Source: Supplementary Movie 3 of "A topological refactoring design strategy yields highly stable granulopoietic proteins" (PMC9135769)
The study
The authors redesigned the fold of human granulocyte-colony stimulating factor (G-CSF) around its receptor-binding site and tested the resulting proteins on cells. NFS-60 is a mouse blood-forming cell line routinely used to measure the proliferative effect of G-CSF.

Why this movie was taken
It is one of four time-lapses of NFS-60 cells, each with a different treatment: PBS only, recombinant human G-CSF (10 ng/mL), and the designs Boskar3 and Boskar4 (4 µg/mL each). This one is Boskar3. Images come from an IncuCyte live-cell system, ×10 objective, 37 °C, 5% CO2. They appear to be unstained transmitted-light images; no fluorescent marker is described. Three fields lie side by side, probably replicates, but the paper does not say. Each has a yellow scale bar, hard to read here, and a clock, running from about 0 d 8 h (first digit hard to read) to 9 d 20 h. The caption instead says 136 h. Frames appear to be about 4 h apart, inferred from the clock.

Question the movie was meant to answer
How does the NFS-60 cell population change over time with Boskar3, if at all?

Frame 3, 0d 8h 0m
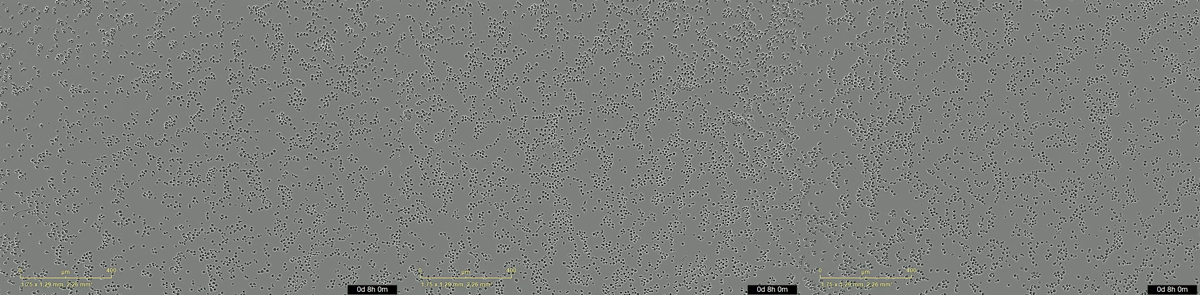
NFS-60 cells are mouse myeloid cells that depend on a cytokine such as IL-3 or G-CSF to stay alive and divide. In other work, G-CSF brings two receptor chains together at the cell surface. Their bound JAK kinases then activate STAT3/STAT5, Ras-MAPK and PI3K signalling, which drives cells through the cycle and holds back apoptosis; without a factor, NFS-60 cells typically stop dividing and die. Boskar3 carries the receptor-binding site of G-CSF on a redesigned fold, so population growth tests whether this protein can engage the receptor in a way that signals. The dose is 400 times that of G-CSF by mass, so growth alone would not show equal potency.

At 8 h on the clock, the population is sparse and looks largely healthy. The cells are round, separate bodies with smooth, bright-rimmed outlines, as expected of weakly adherent blood cells, and little debris lies among them. They sit singly, in pairs, and in loose chains and one-layer patches, with much bare floor left for growth. Some touching pairs may be recent daughters, but settling and drifting together would look the same. One frame cannot show whether the cells are responding to Boskar3 or still living on earlier factor exposure; the change in number will.

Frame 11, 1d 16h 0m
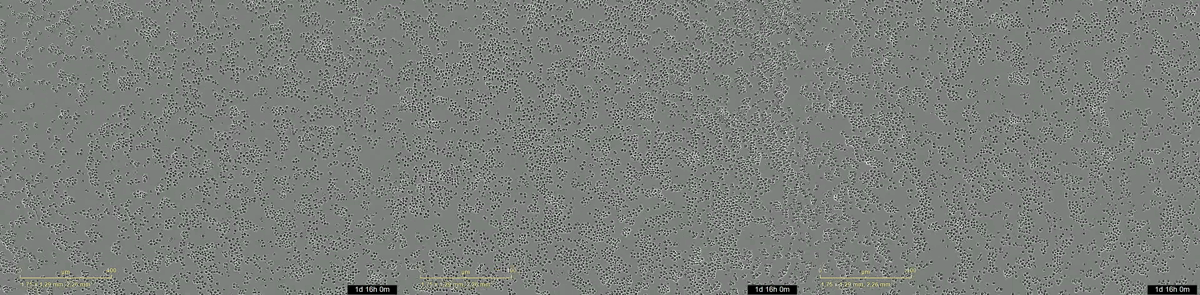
The NFS-60 population is expanding: over these 32 h cell number rises about one and a half times, by roughly 40 to 55% in each field. The rise is slight at first, near 8% by 20 h, then clearer. Cells given G-CSF, in the companion movie, show the same slow first hours, so the lag probably reflects cells restarting the cycle after plating or factor removal rather than slow action of Boskar3. Small patches of touching cells enlarge and merge into broad one-layer islands while bare floor shrinks. Much of the shifting of patches between time points is shared by all three fields, so it comes from the imaged position rather than from migration.

Most cells stay round and bright-rimmed, with little sign of widespread shrinkage or fragmentation. In the companion PBS movie, unfed cells shrink and their number falls by about a fifth over the same hours, so earlier factor exposure does not carry them through a division. Growth here therefore depends on Boskar3, most likely through the G-CSF receptor: in other work, NFS-60 cells lacking that receptor respond neither to G-CSF nor to related designs (PMC7755208).

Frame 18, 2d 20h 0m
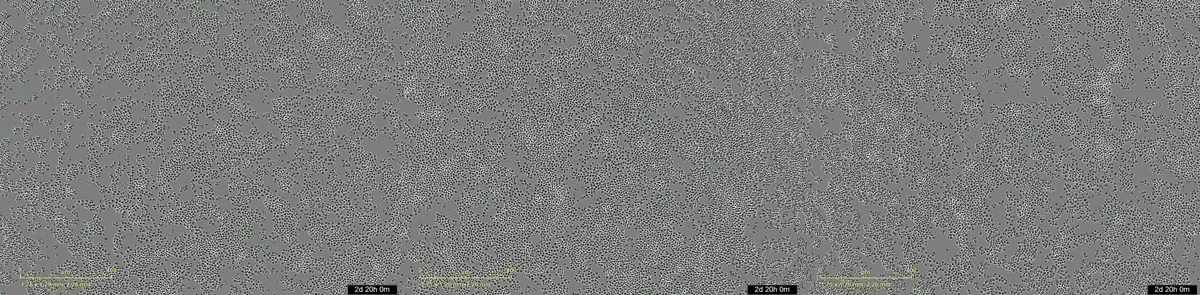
The NFS-60 population is still expanding and has begun to crowd. Over these 28 h, the islands of touching cells widen and fuse in all three fields into a nearly continuous layer, leaving only scattered bare gaps. Countable cells increase by about two thirds, a doubling time near 38 h, though piled cells are partly missed. The gain is steady, with no single burst, as expected of cells dividing out of step. Because all three fields fill together, drifting in from elsewhere is a poor explanation.

Leftover factor is no longer a plausible cause, since cells given only PBS in the companion movie keep open floor and do not multiply. Boskar3 is probably keeping the G-CSF receptor active, so STAT5 and Ras-MAPK signals drive repeated cycles while survival signals restrain apoptosis. Cells given G-CSF are already packed into a full layer by this time from a similar starting number, so at these doses Boskar3 drives slower growth.

Cells in the densest areas look smaller and tightly packed, with no obvious wave of fragmentation; crowding probably explains this. A few bright clumps suggest that cells are starting to pile up, so space, nutrients or Boskar3 itself may soon become limiting.

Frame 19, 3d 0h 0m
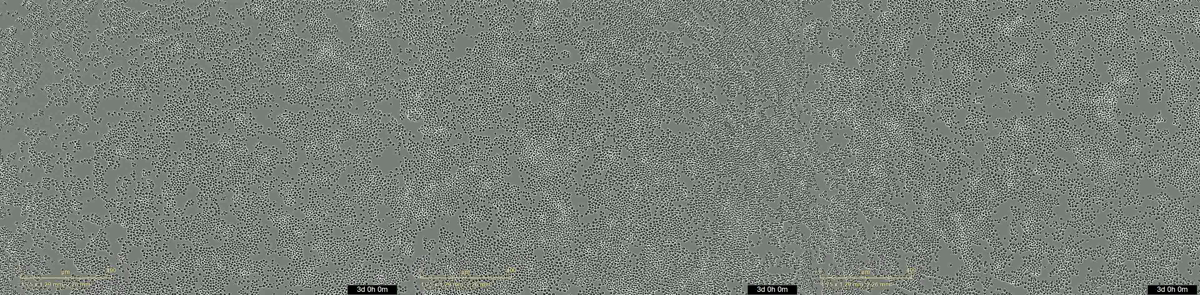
The NFS-60 population gains slightly over these 4 h: cells form a crowded, nearly continuous layer, and most bare gaps narrow in all three fields. Countable cells rise by several percent in each field. At the earlier pace of about one doubling in 38 h, a gain of about 7 to 8% would be expected, so this fits continued cycling, but one interval cannot show whether growth is slowing.

Neighbourhoods hold together. The same irregular gaps and small isolated islands can be recognised at both times, displaced together by the same amount in all three fields, which points to a shift of the imaged position rather than cell migration. Islands that keep their shape while their gaps narrow favour local division over drifting as the way they grow.

Cells remain round and distinct, with no wave of shrinkage or fragmentation, so survival signalling through the G-CSF receptor is probably still sufficient, and neither Boskar3 nor nutrients look limiting yet.

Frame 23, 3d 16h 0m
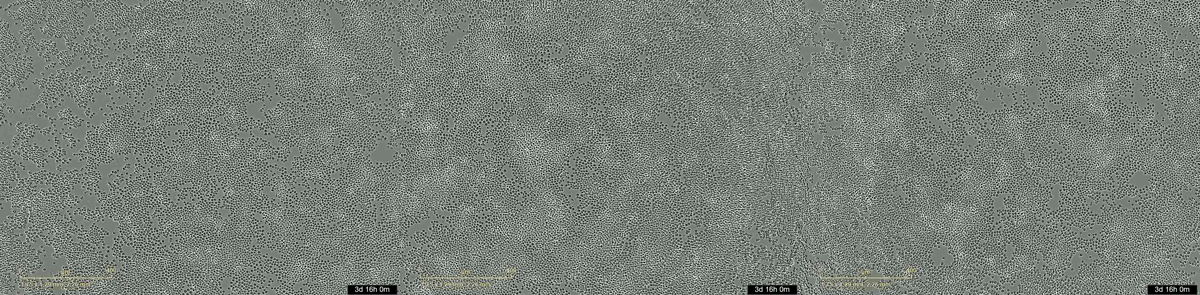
The NFS-60 population keeps expanding and is running out of floor. Over these 16 h the same bare gaps shrink steadily from their edges, many closing completely, while cells around them pack tighter. Because the gaps fill where they lie, local division that pushes neighbours into free space explains this better than cells drifting in. The pace looks gradual, with no burst or pause, and all three fields follow, though some gaps persist.

Cells now also seem to build upward: the bright, blurred patches widen and single outlines are lost there, as expected if cells overlie one another out of focus, which supports the earlier hint of piling up. Blood-forming cells normally grow in suspension, so touching neighbours need not halt their cycle. Covered area will therefore increasingly underestimate cell number.

No wave of fragmentation is visible, so Boskar3 is probably still sustaining receptor-driven proliferation and survival, although death inside the blurred patches could be missed.

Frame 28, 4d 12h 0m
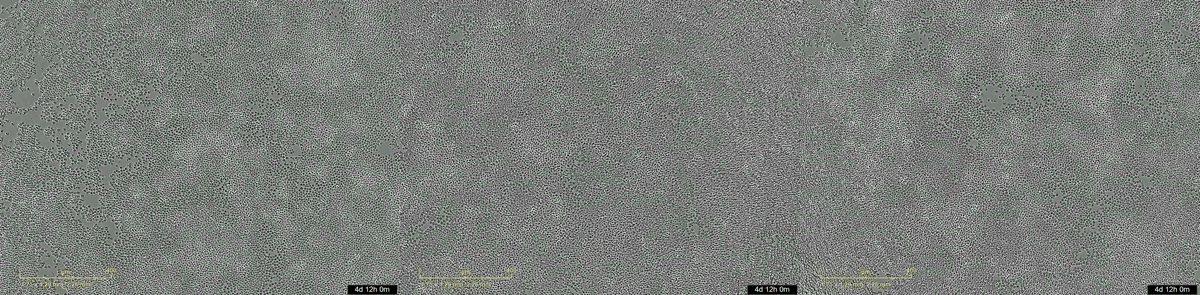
The NFS-60 population is still growing, but increasingly upward rather than outward. Over these 20 h most remaining interior gaps narrow and close, largely within the first 12 h or so, while the blurred areas where cells overlie one another spread and merge, most clearly in the first and third fields. Continued division without free floor is the likeliest cause, since blood cells that do not spread can be displaced onto their neighbours.

The sparsest side of the first field loses about half of its bare floor but stays visibly open beside dense areas, and the main gap of the third field shrinks to a remnant holding a few isolated cells. Crowding is therefore not pushing cells evenly across the floor, so pressure from division probably acts only over short distances; uneven settling could add to this. Slower gap filling late on need not mean slower cycling, because new cells in upper layers go uncounted.

No widespread shrinkage or fragmentation is apparent, although overlap and image grain limit this reading. Boskar3 is probably still sustaining receptor signalling past four days, even as a larger population consumes more nutrients and ligand.

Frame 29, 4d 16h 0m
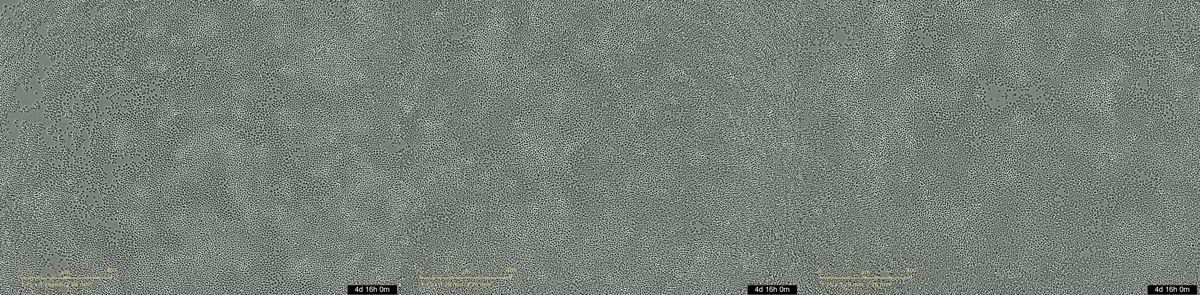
The NFS-60 population changes little over these 4 h: cells remain a nearly continuous, crowded layer in all three fields, with blurred patches of overlying cells in much the same places. If cells kept the earlier pace, only about 7 to 8% more would be expected, and many would join upper layers where they cannot be counted. This interval therefore cannot by itself distinguish continued cycling from a slowdown.

The open spaces along the sparse side of the first field persist but look somewhat narrower, as expected if cells there still divide into free floor. The main gap of the third field stays open, with isolated cells inside. Image quality changes between these frames, so neither detail is strong evidence.

Cells show no abrupt collapse or spreading debris, so survival signalling, probably through Boskar3-bound G-CSF receptor, still appears sufficient; scattered deaths could be hidden.

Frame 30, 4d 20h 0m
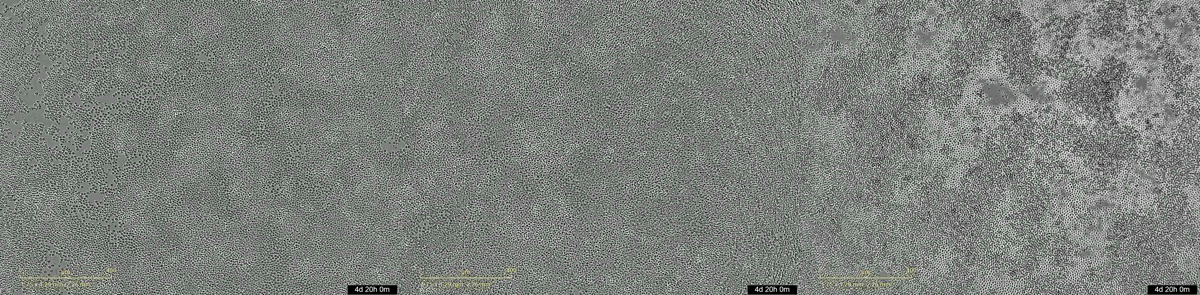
The NFS-60 population shows no clear change in number over these 4 h. Cells in the first two fields remain a crowded, nearly continuous layer, and the loosely packed side of the first field stays open.

The third field abruptly turns into a mosaic of pale and dark patches, but cells still fill both kinds of patch, and the larger bare gaps lie where they were; some smaller ones look narrower or blurred. Mass death or detachment should have opened new floor or left debris, and growth could not restructure a whole field in one interval while sparing the other two. A change in focus or image contrast is the likeliest cause, perhaps exaggerating height differences between single-layer and piled cells.

A real local change in cell state cannot be excluded until later frames show whether the pattern lasts. For now, the persistent cell cover suggests that Boskar3-driven survival signalling probably still holds, though this interval says little about division.

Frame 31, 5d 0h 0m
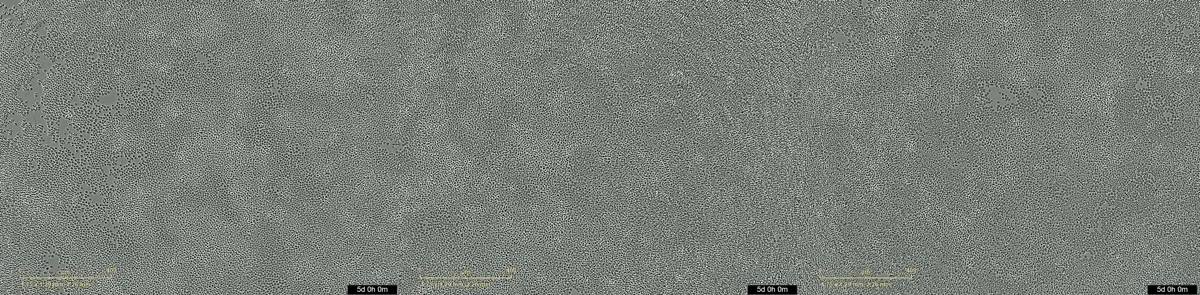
The NFS-60 population shows at most a slight gain over these 4 h, and the third field's mosaic is gone: its cells again form an even, crowded layer of round, separate bodies. Cells could hardly die, detach or change state in patches and then restore the layer within 4 h, so the mosaic was a focus or contrast effect, which settles the doubt left in my last note.

The main bare gaps remain in the same places with isolated cells inside, but the largest one in the third field is clearly smaller now than it was just before the mosaic. That narrowing, seen again in normal contrast, fits cells still being added at its edges. The loosely packed side of the first field stays open and also narrows slightly.

Cells now cover nearly all the floor in all three fields, so further division would mostly add cells to upper layers, and a flat appearance cannot separate cycling from a plateau. The absence of spreading debris or new floor suggests that survival signalling, probably through Boskar3-bound G-CSF receptor, continues into day five of the clock.

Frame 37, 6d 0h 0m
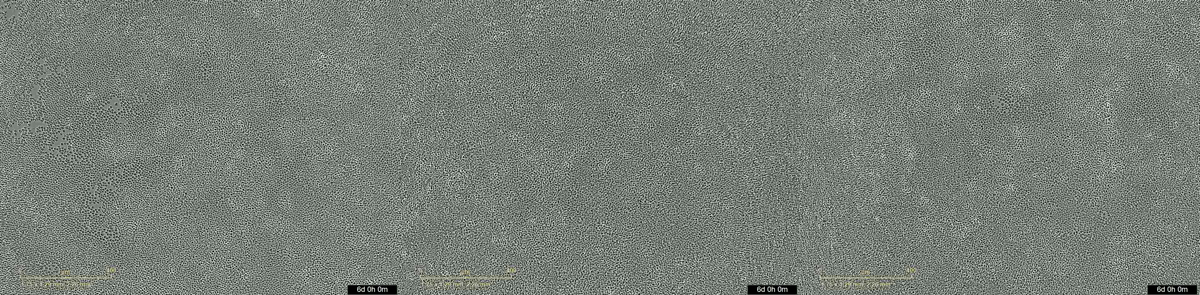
The NFS-60 population appears to have kept adding cells during this day, now by filling its last open floor. The loosely packed side of the first field and the main gap in the third, both still open at 5 d, are largely occupied by round, separate cells at 6 d. The filling is steady: both the sparse side and the gap lose at least half of their bare floor in the first 12 h and most of the rest in the second. Continued division is the likeliest cause, although piled cells sliding down into free space could contribute. The sparse side does not close more slowly than it did a day or two earlier, so a growth stop by day five is unlikely, at least beside free floor.

The second field was already full and shows no clear change in density. The pale patches of overlying cells rearrange abruptly in the last 4 h, when all three fields shift together, so the imaged position explains this better than growth.

No new bare floor or debris appears. Survival signalling, probably from Boskar3-bound receptor, seems to persist, but with the floor full, further growth or slowdown will be nearly unreadable.

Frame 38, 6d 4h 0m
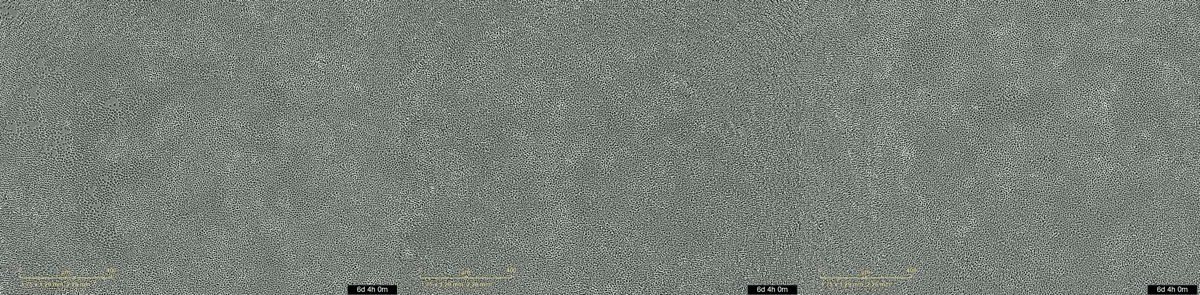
The NFS-60 population changes little over these 4 h, apart from one small sign that its last open space is still closing. In the third field, the remnant of the main gap shrinks to a smaller bare spot, and the loosely spaced cells beside it now sit closer together and look more like their neighbours. Landmarks around it keep their arrangement, so this is the same gap. A few local divisions could fill so little space, but cells settling or sliding from piled areas would do it equally well, and a slight focus change could add to the effect. It says little about division rate.

Elsewhere cells still cover the floor in all three fields, and the pale patches of probable overlap shift only modestly. Cells show no spreading debris or new bare floor, so survival signalling, probably through Boskar3-bound receptor, has not visibly failed, though upper layers could hide scattered deaths or a growth plateau.

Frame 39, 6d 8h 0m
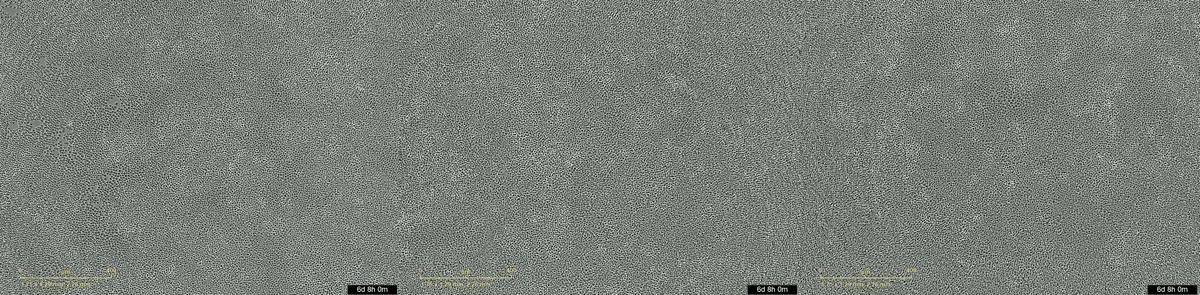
The NFS-60 population shows no measurable change in number over these 4 h, as cells still cover the floor in all three fields. The one directional sign continues: in the third field the last small bare spot is now barely distinguishable, with round cells close around it. Filling it needs only a few cells, so a local division, a cell settling from above or a slight focus change would each suffice, and it says nothing about rate.

The pale patches of probable overlap loosen or shift, most clearly beside this area. Loosely attached cells in upper layers could be rearranging, but changes this small also occur with focus, so I would not read them as growth or loss.

Cells leave no new bare floor or spreading debris, so there is no visible sign that survival signalling, probably through Boskar3-bound receptor, has failed. A full layer would look much the same whether cells were still cycling or had reached a nutrient-limited or ligand-limited plateau.

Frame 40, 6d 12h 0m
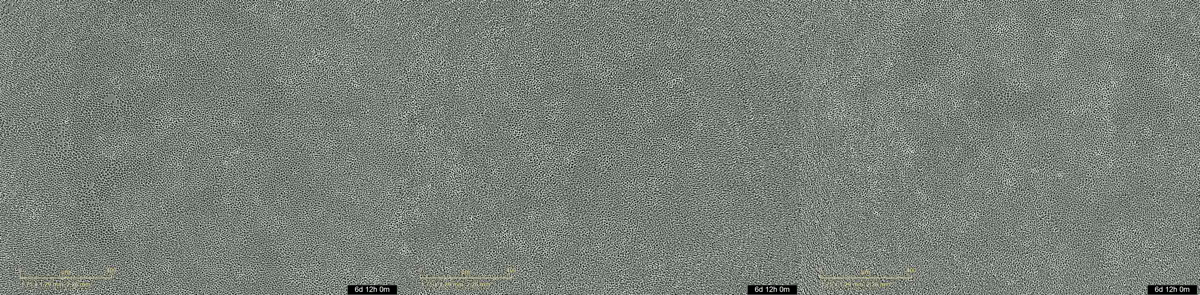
The NFS-60 population shows no measurable change in number over these 4 h. Cells cover the floor in all three fields, and the last small bare spot in the third field can no longer be picked out, so the bottom layer there is now effectively complete.

In the third field, cells look slightly less distinct, and the pale patches of probable overlap are more diffuse and partly rearranged. Further division could do this by pushing more cells into upper layers, but a small focus or field shift would look the same, and the patches have changed back and forth before, so I would not count it as growth.

Cells open no new floor and leave no spreading debris, so survival signalling, probably through Boskar3-bound G-CSF receptor, has not visibly failed. With the bottom layer full, cell cover can now reveal a large loss but hardly any further gain.

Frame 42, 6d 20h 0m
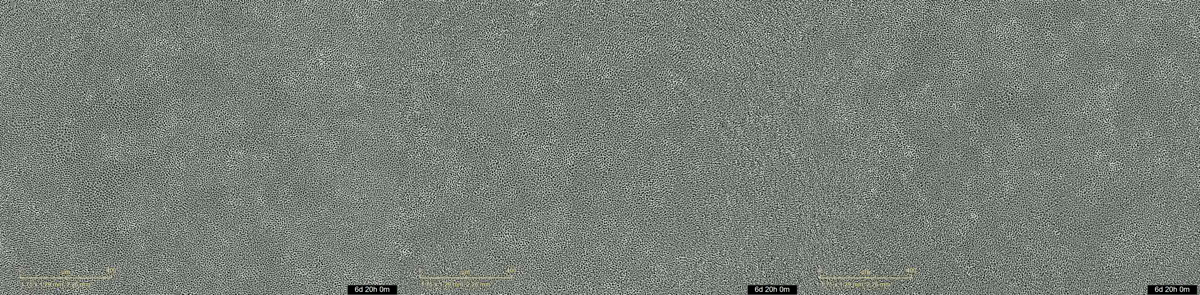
The NFS-60 population shows no measurable change in number over these 8 h: cells still form a full, crowded layer in all three fields, with no new bare floor or spreading debris. Survival signalling, probably through Boskar3-bound G-CSF receptor, therefore has not visibly failed.

In the third field, several small pale clumps of probably piled cells stay in nearly the same places throughout. The fine pattern of individual cells is only partly preserved from one time point to the next, so a clump can keep its place while its cells shift or are replaced. In the companion PBS movie, shrunken unfed cells usually keep their fine arrangement better between time points, which makes an inert layer here less likely, although focus changes also blur the fine pattern.

Along the side of the second field next to the third, cells become coarser-looking and less distinct, progressively over both steps. Added cells in upper layers could do this, but so could a tilted focus, so it needs to persist before it counts as growth. Slow cycling and a plateau remain indistinguishable.

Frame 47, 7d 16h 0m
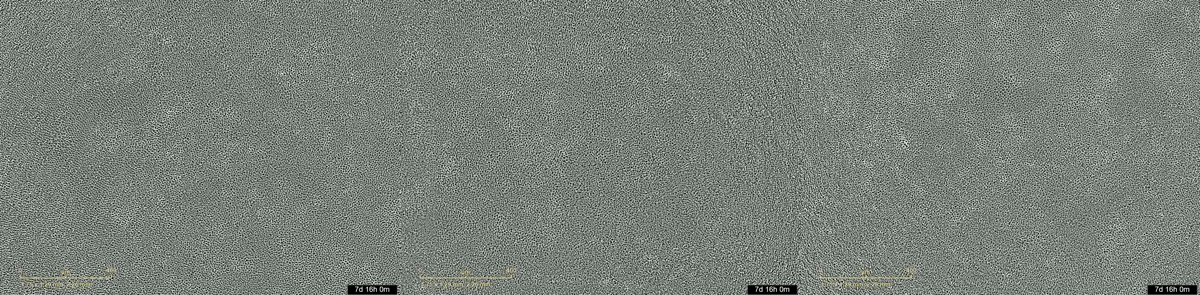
The NFS-60 population shows no measurable change in number over these 20 h. Cells keep a full, crowded layer in all three fields, with no new bare floor or spreading debris, so survival signalling, probably through Boskar3-bound G-CSF receptor, has not visibly failed.

At the early pace, the population would gain nearly half again in this time, nearly all in upper layers. Yet the small pale clumps of probably piled cells in the third field hold their places without steadily widening. This leans toward slower division, perhaps because nutrients or ligand are running down, but evenly stacked cells would be hard to see, and deaths could offset births. The layer is not simply static: the fine pattern of individual cells becomes steadily less alike with time, although the clumps remain, as expected if live cells still shift or are replaced within it.

The coarse texture along the side of the second field next to the third weakens at 7 d 12 h and returns 4 h later. Cells could hardly be lost and replaced that fast, so focus contributes, and the progressive change in my last note should not count as growth.

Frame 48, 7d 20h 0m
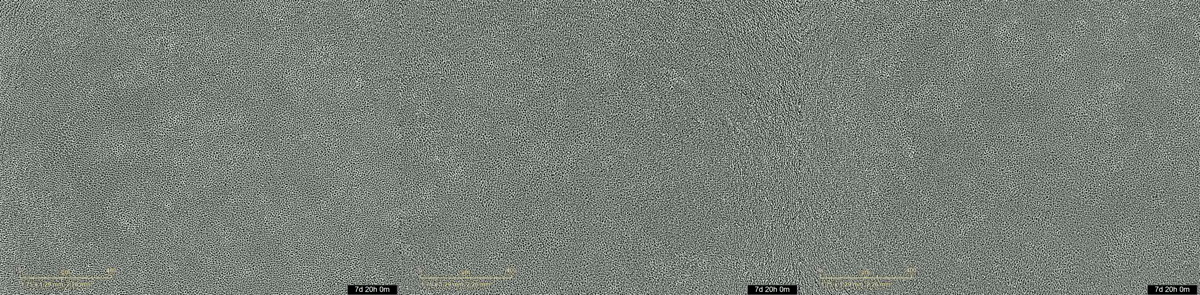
The NFS-60 population shows no measurable change in number over these 4 h: cells keep a full, crowded layer in all three fields, with no new bare floor or spreading debris. This adds one more interval without visible failure of survival signalling, probably through Boskar3-bound G-CSF receptor.

In the third field, the small pale clumps of probably piled cells become fainter and more diffuse, but the main ones can still be recognised in nearly the same arrangement. Clumped cells dispersing or dying should have broken up that arrangement, so a focus change is the likelier cause, and the fading should count as neither loss nor levelling by growth. The coarse texture where the second field meets the third persists and looks slightly stronger, but it has come and gone before.

Clumps that keep their places without widening still fit slowed division, though 4 h adds little to that case and unseen stacking or balanced births and deaths remain possible.

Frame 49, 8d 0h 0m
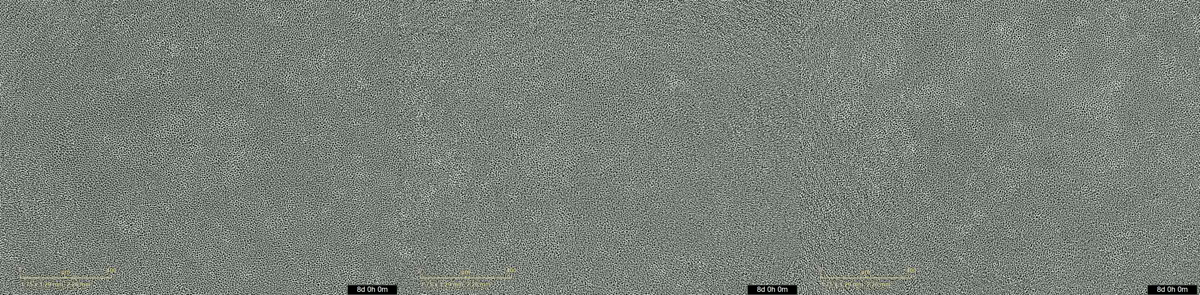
The NFS-60 population shows no measurable change in number over these 4 h. Cells still cover the floor of all three fields, tightly packed, with no new gaps or spreading debris, so survival signalling, probably through Boskar3-bound G-CSF receptor, has not visibly failed.

In the third field, the small pale clumps of probably piled cells look sharper again in much the same arrangement, which supports reading their fading in my last note as focus rather than dispersal. Faint pale patches also appear along the near sides of the second and third fields, while the coarse texture between these fields weakens. Division could hardly build such patches in one interval, so a focus change is likelier, and they would need to persist before counting as new piling.

The case for slowed division is neither strengthened nor weakened, because births into upper layers and scattered deaths both remain hidden.

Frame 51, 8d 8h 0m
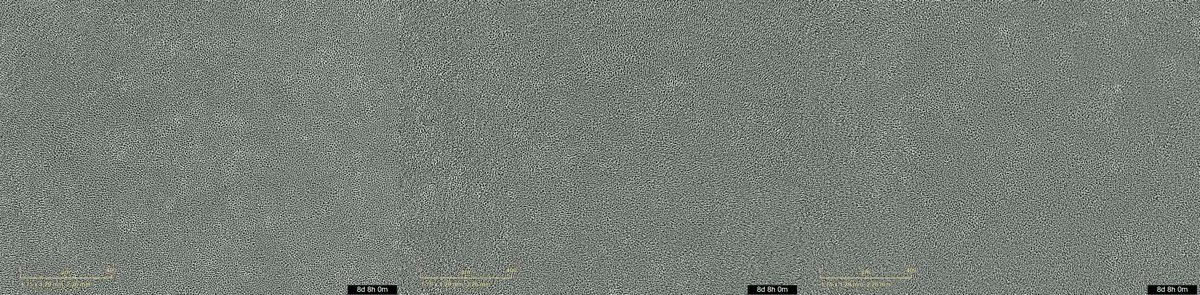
The NFS-60 population shows no measurable change in number over these 8 h. Cells still cover the floor of all three fields without new gaps or spreading debris, so survival signalling, probably through Boskar3-bound G-CSF receptor, has not visibly failed.

The faint pale patches that appeared along the near side of the third field at 8 d 0 h last one more time point, then largely fade, so they do not meet the test for new piling. The field's older clumps fade too, yet two of the most compact keep their places; cells dispersing or dying would hardly spare that arrangement, so focus is the likelier cause. The coarse texture between the second and third fields strengthens and then weakens within these 8 h, again too fast for cell gain and loss.

Clumps that stay put without widening still fit slowed division, but hidden stacking or births balanced by deaths would look the same.

